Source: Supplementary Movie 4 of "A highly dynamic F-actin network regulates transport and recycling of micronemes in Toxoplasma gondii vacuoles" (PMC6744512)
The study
The authors label the microneme protein MIC2 and F-actin in T. gondii tachyzoites, which multiply inside a vacuole in human foreskin fibroblasts, and ask what happens to the mother's micronemes (secretory organelles) as daughter parasites form.

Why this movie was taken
It is part of the live imaging of MIC2 together with F-actin, with no drug treatment mentioned. It shows one large vacuole with many parasites, by structured illumination microscopy (SIM). Green is MIC2-Halo, marking MIC2 vesicles; orange is an actin chromobody that binds F-actin. Colours are assigned for display. The methods describe a single dye for MIC2 in such movies, so old and new MIC2 are probably not distinguished. The white and red boxes appear to be enlarged at right, in the panels with matching borders. In the related figure, white arrows mark MIC2 vesicles and cyan arrows actin filaments; the same use here is likely but not stated. The clock runs from 0 to about 4 min 40 s over 30 frames (about 10 s apart). Scale bar 5 µm.

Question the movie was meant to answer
How are MIC2 and F-actin arranged in the vacuole, and does either signal change over time?

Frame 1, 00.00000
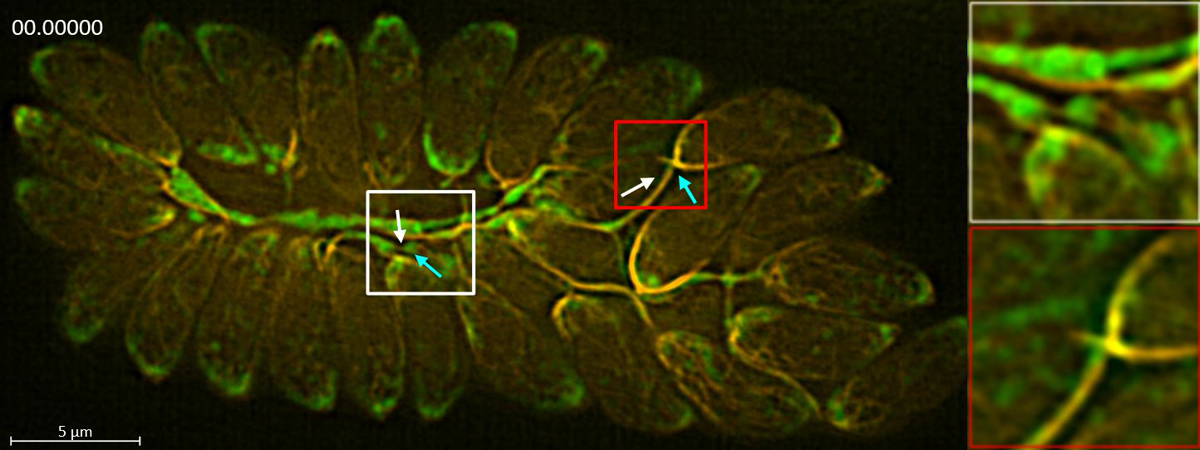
These Toxoplasma tachyzoites share one vacuole inside a fibroblast, and they probably all descend from a single invader. Each round of division builds two daughters inside a mother, and the progeny stay joined at their basal ends through a residual body and F-actin-rich connections. Micronemes normally sit at the apical end, where they release adhesins such as MIC2 for motility and invasion. A dividing mother must therefore either discard hers or pass them on, and the movie probes whether MIC2 vesicles travel along the actin network, as recycling would require.

Here more than twenty parasites lie in two rows, with MIC2 capping many of their outward, apical ends. MIC2 is also abundant far from those caps: it fills a strand along the vacuole's central axis, swells into round, vesicle-like bodies there, and forms crescents at some inward, basal ends. F-actin runs beside this strand and branches between parasites, curving around the poles of some. In the less orderly part of the vacuole, thick filaments carry comparatively little MIC2.

The vacuole thus appears mature and still connected, with no sign of egress. MIC2 lies close to F-actin in places, but one frame cannot show transport, and with a single dye the central MIC2 could be inherited, newly made or left behind.

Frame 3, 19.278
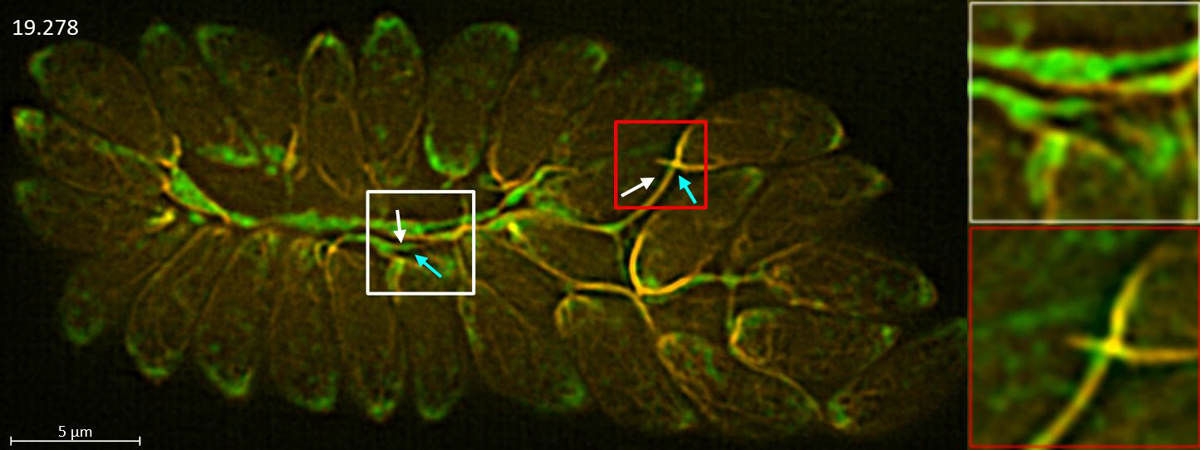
The vacuole's scaffold holds still while a small part of its MIC2 rearranges locally. Beside the central strand, one rounded MIC2 body keeps its shape for the first ten seconds, then flattens and lengthens toward the neighbouring MIC2-filled strand, and a faint MIC2 bridge fills the gap between them. Its centre shifts by only about a tenth of a micrometre, whereas actin-dependent Rab6 vesicles inside these parasites run at about 0.9 µm/s (PMC7880465). It is probably being pulled or squeezed within a flexible membranous connection, although a move through the focal plane could look similar, and fusion is not resolved. The larger MIC2 bodies beside it stay put.

At the adjacent parasite's inward pole, an F-actin filament becomes clearer along the cell's side, next to a stable MIC2 patch. This suggests filament growth, bundling or repositioning. In contrast, the F-actin junction in the less orderly region keeps its branches, so the main network persists even as finer filaments change. None of this yet shows MIC2 travelling along actin.

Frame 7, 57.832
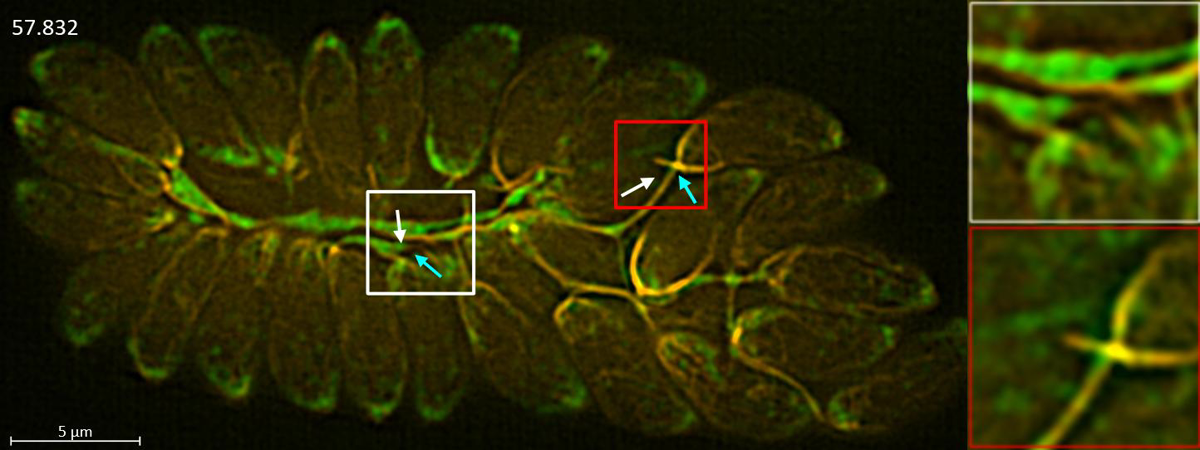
The small MIC2 body beside the central strand creeps on toward its neighbour and then stops. It rounds up from its stretched form and advances steadily, about a tenth of a micrometre every ten seconds, reaching the tip of the MIC2-filled strand by about 48 s and staying there. That is roughly a hundredfold slower than the actin-dependent vesicle runs measured inside these parasites (PMC7880465). A steady creep suits a vesicle drawn or squeezed along a narrow connection better than an elastic recoil, though short actin-driven steps between frames remain possible. A thin F-actin arc becomes clearer on its trailing side, but whether it holds or pushes the body is unknown. The two MIC2 structures now touch without clearly fusing.

The central strand itself begins to thin at narrow points, including the neck joining a large oval MIC2 body to the strand's outer segment.

F-actin at the parasites' inward poles remodels within tens of seconds. The filament along one cell's side breaks into faint patches, while a short filament clarifies beside the next parasite's MIC2 crescent. This probably reflects turnover, although movement in depth could contribute. The thick F-actin junction persists, so visible F-actin remodelling remains confined to fine filaments.

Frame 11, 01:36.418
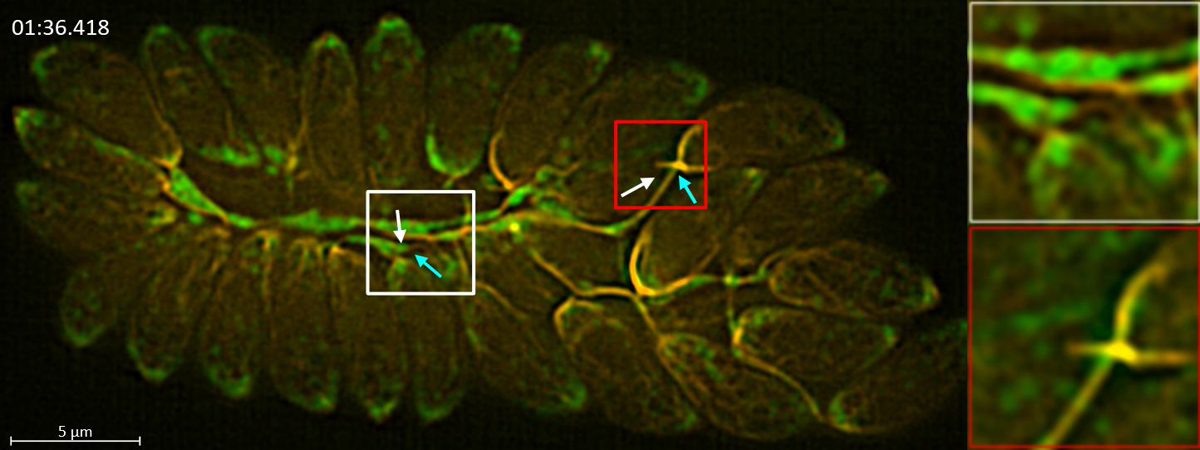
The central MIC2 strand pinches apart at one place. The neck between a large oval MIC2 body and the strand's outer segment, already thin at 58 s, loses its MIC2 by about 77–87 s. The oval body keeps its signal, while the cut-off segment rounds up and dims by roughly a third. From about 68 s the F-actin filament running from this segment, straight until then, buckles into a shallow V, as a filament might when tension on it is released or its ends are pushed together. Constriction of a membranous connection or actin-based pulling could separate the two, though the segment may also be tilting out of focus. At the inward pole next to the oval body, an F-actin arc thickens.

The small MIC2 body stays docked at its strand's tip, with a faint waist between them, so its earlier slide was a short step into a stable position.

The thick F-actin junction keeps its node, but its short arm swings about ten degrees toward the branch below, as expected of flexible bundles on a common hub. Fine filaments at the inward poles keep fading and reappearing.

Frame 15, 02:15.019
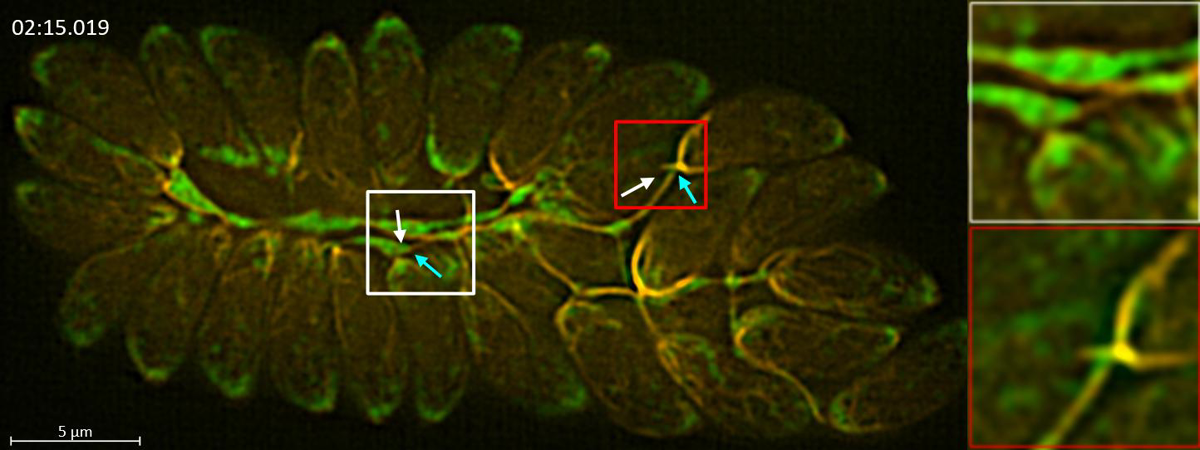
F-actin keeps remodelling at its fine ends while the vacuole's main connections and MIC2 stores hold. At the inward pole of the parasite just below the central strand, F-actin becomes clearer again along one shoulder, from a short stub beside the MIC2 patch at 96 s to a curved filament tracing the pole by 125–135 s. Earlier a filament in this area sharpened and then broke up, so actin probably assembles or bundles there repeatedly, although slight tilting of the pole could also bring a persistent filament into focus. The MIC2 patch it borders does not move along it.

At the thick F-actin junction, the short arm loses nearly half its signal between 106 and 135 s and turns a few degrees further toward the branch below, which leans toward it in turn. The angle between the two narrows from about 50 to 45 degrees. The curved branch stays strong beyond its bend and the node barely moves, so this is a rearrangement of arms around a stable hub. MIC2 signal on the lower branch rises by 135 s.

The small MIC2 body remains docked at the strand's tip. Proximity to actin still produces no visible MIC2 transport at this sampling.

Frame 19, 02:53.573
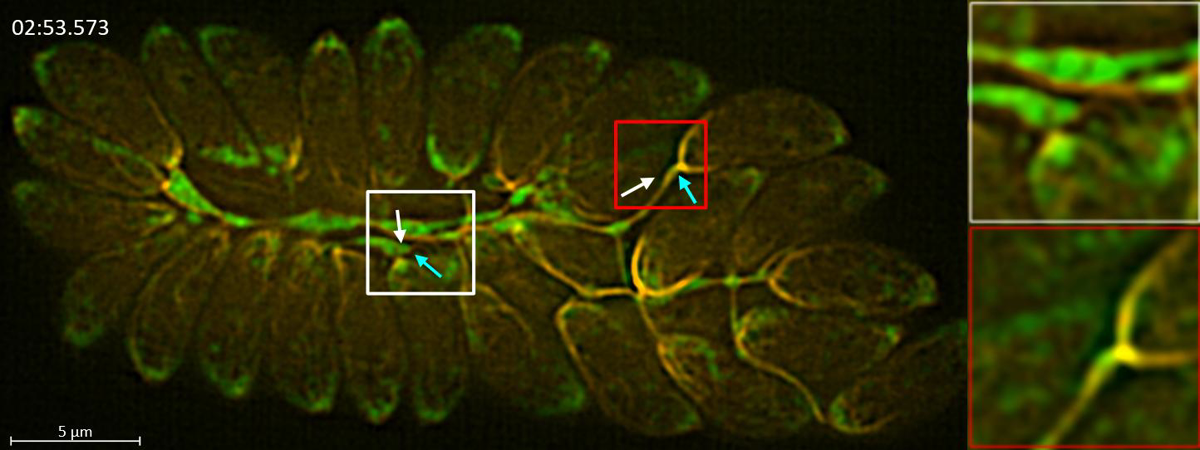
The thick F-actin junction loses a separate arm, most probably by zipping it onto its neighbour. The short arm is present at 135 s, gone by about 145 s and does not return. It had lain about 45 degrees from the branch below; by 145 s only one bundle occupies that side, bent slightly toward the arm's old position. The stretch of this bundle nearest the node then carries more F-actin signal than before, by 154 s about as much above background as the arm and branch had together at 135 s. Lateral bundling explains both the loss and the gain. Severing and disassembly, or a swing out of focus, would explain only the loss. The two neighbouring branches stay attached, so the node is a durable hub whose arms can be rearranged.

MIC2 signal lies along the merged bundle's edge, but no discrete MIC2 vesicle is seen moving.

At the inward pole below the central strand, the shoulder filament straightens, breaks into faint patches by about 154 s, then partly reappears farther along the pole. This supports repeated remodelling there, although tilting remains possible. The MIC2 patch beside it and the docked MIC2 body stay in place throughout.

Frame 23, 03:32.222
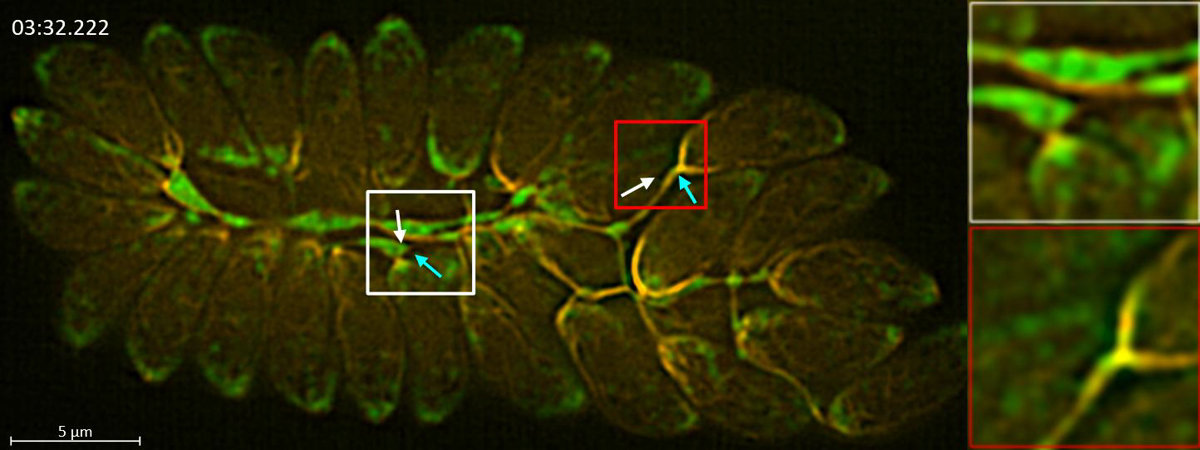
The thick F-actin junction keeps its node and three remaining branches, and the lost arm does not return, so that rearrangement lasts. The bundle that took its place keeps its raised F-actin signal. The curved branch now changes instead. Close to the node it straightens into a short, strong segment, while beyond its bend the actin signal thins, to a fainter, patchy line by about 203–212 s. Loss or unbundling of filaments away from the hub would explain this, as would that stretch of the parasite's edge tilting out of focus.

Farther along the lower row, F-actin starts to concentrate at one parasite's inward pole: the arch over it shortens, and its signal gathers toward one end by 212 s. Local assembly or gathering of existing filaments could do this.

At the inward pole below the central strand, the shoulder filament shows only as a weak arc, clearest at about 193–203 s. The MIC2 patch beside it stays put. The docked MIC2 body also stays at the strand's tip, and the waist between them fills slightly, so the two may be joining, although they remain distinguishable.

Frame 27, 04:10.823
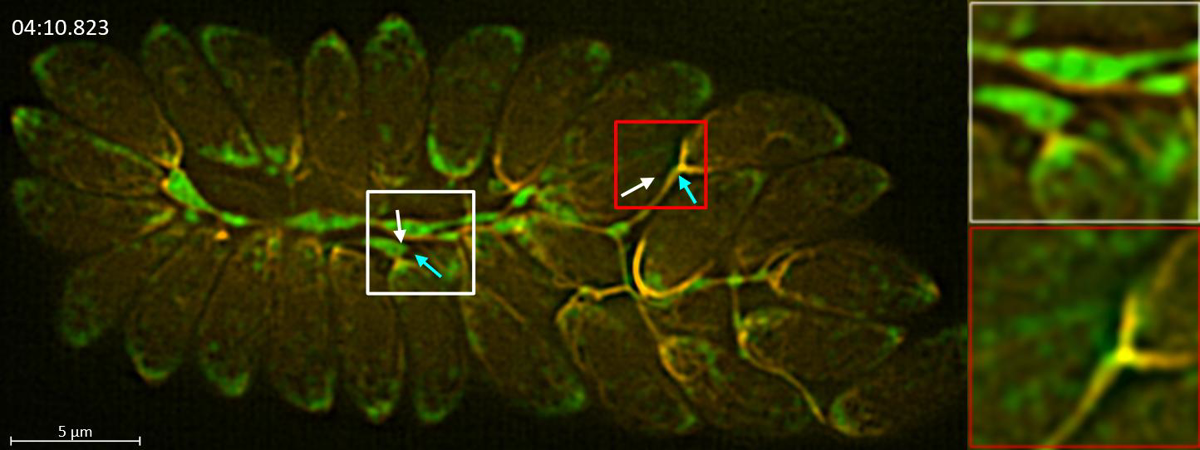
F-actin condenses into a compact focus at one inward pole while a long F-actin link elsewhere starts to come apart. The focus, about half a micrometre across, grows from the end of the faint arch at 212 s to one of the vacuole's strongest actin signals by 251 s, with no matching rise in MIC2. Such steady local growth suggests assembly or gathering of filaments, although a bundle turning end-on could contribute. In other work the formin FRM3 sits at the basal pole and residual body (PMC6372287), but it is not labelled here.

In the less orderly region, the oblique F-actin branch between two parasites loses more than half its signal, and by 251 s it frays into a thin loop where it meets its branch point. The thick branch on the other side stays strong, so a general loss of label or focus is unlikely. A MIC2 spot at this branch point brightens by about 232–241 s without travelling.

Below the central strand, the shoulder filament becomes a continuous arc within one ten-second step at 251 s. The thick junction keeps its node and three branches, its curved branch still patchy. The docked MIC2 body does not move.

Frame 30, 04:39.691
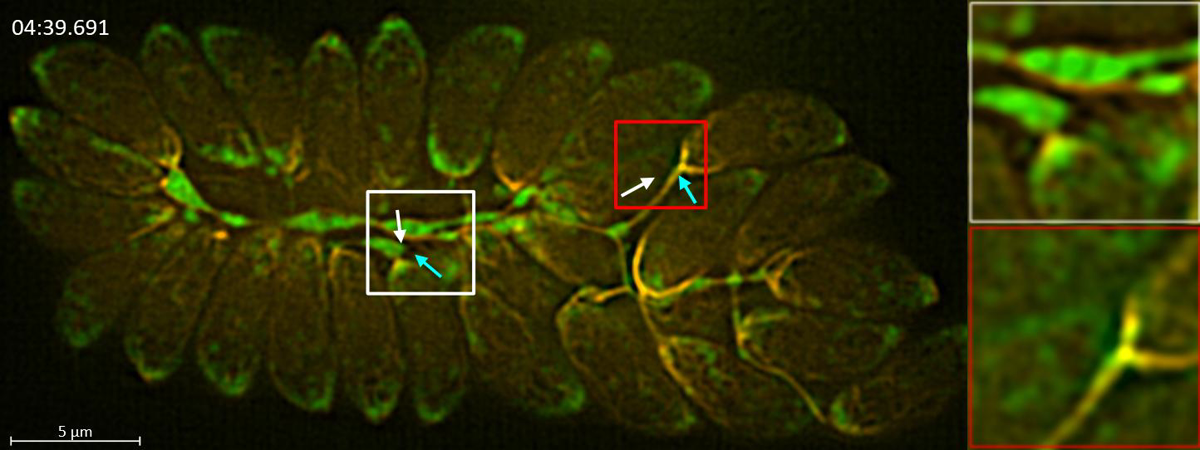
One of the vacuole's longer F-actin links is now lost as a sharp connection. By 261 s the oblique branch between two parasites has a gap beside its branch point, where F-actin is close to background, and only a diffuse band remains along its former course. The thick branch on the other side stays bright, and the branch point, still carrying its MIC2 spot, remains connected to it and to the F-actin around the neighbouring parasite's pole. Detachment or severing of the bundle followed by unbundling would explain this sequence. Local sinking of that parasite border out of focus could mimic it, since some haze builds up in this part of the vacuole.

The compact F-actin focus at the inward pole farther along the row persists, so it is more than a flicker. Below the central strand, the shoulder arc loses most of its length by 270 s, and a short stub returns beside the MIC2 patch by 280 s.

The thick junction keeps its node and three branches, and its curved branch fluctuates. Over the whole movie, most main connections keep their layout, but individual arms and links are remade within tens of seconds. MIC2 bodies shift, pinch apart and dock over short distances. Sustained MIC2 transport along actin is not seen, although ten-second sampling could miss fast runs.

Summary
Toxoplasma tachyzoites in this vacuole remain linked at their inward, basal ends by an F-actin network, while MIC2 occupies many apical caps, some basal crescents and a central strand. Over 4 min 40 s the overall layout holds and no egress occurs, but both signals rearrange locally. One small MIC2 body creeps about 0.4 µm toward a neighbouring strand, at about 0.01 µm/s, docks by 48 s and stays there. The central strand becomes more segmented: a neck beside a large oval MIC2 body empties by about 87 s, and other waists thin, while total MIC2 signal stays within about 15%. One thick F-actin junction loses a short arm between 135 and 145 s, most probably zipped onto the branch below, which gains a matching amount of signal. An F-actin focus builds at one inward pole from about 203 to 251 s and persists. A long oblique F-actin link frays at about 251 s and is broken beside its branch point by 261 s. The actin network is therefore durable in outline but remodelled in its parts, with mostly retained MIC2. Tilting or focal drift could contribute to the fine changes.

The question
The movie answers partly. The arrangement is clear from 0 s: MIC2 sits apically, basally and between parasites, partly beside F-actin, while some thick filaments carry little MIC2. Both signals change over time: MIC2 docks and pinches apart within the first 90 s, and F-actin arms merge, condense or break later. The authors describe the movie as transport of MIC2 vesicles on a dynamic F-actin network. The dynamic network is well supported, but the one slide that can be followed is short and about a hundredfold slower than actin-dependent Rab6 vesicle runs in these parasites (about 0.9 µm/s; PMC7880465). The movie does not show a sustained MIC2 run along actin or passage from mother to daughter. Ten-second sampling could miss fast runs, a single dye probably cannot separate old from new MIC2, and nothing here tests whether actin is required.

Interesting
First, MIC2 in the central strand becomes segmented, and a MIC2 patch widens at an F-actin branch point between the rows. Vesicles may cluster where a membranous connection narrows or branches. I am fairly sure of the pattern, since steady total MIC2 argues against bleaching, but not of its cause, and local focus could contribute. Faster volumetric imaging with a membrane marker, with and without actin disruption, would test this.

Second, some parasites keep large basal MIC2 crescents while others show little. They could hold inherited micronemes or await redistribution. The unevenness is clear, its meaning speculative. Pulse-chase Halo labelling with a daughter-bud marker would separate old from new MIC2 and reveal division stage.

Third, the F-actin network rewires within tens of seconds: one arm apparently zips onto a neighbour, one link breaks, and a focus condenses at a basal pole. Confidence is high that the signals change, moderate for zipping and breakage, and low for local assembly at the focus. FRM3 is known at the basal pole and residual body and helps maintain communication between parasites (PMC6372287), so rapid z-stacks with tagged FRM3, and FRM3 depletion, would test whether it builds the focus. Photobleaching a neighbour before and after a link breaks would show whether exchange between parasites stops.

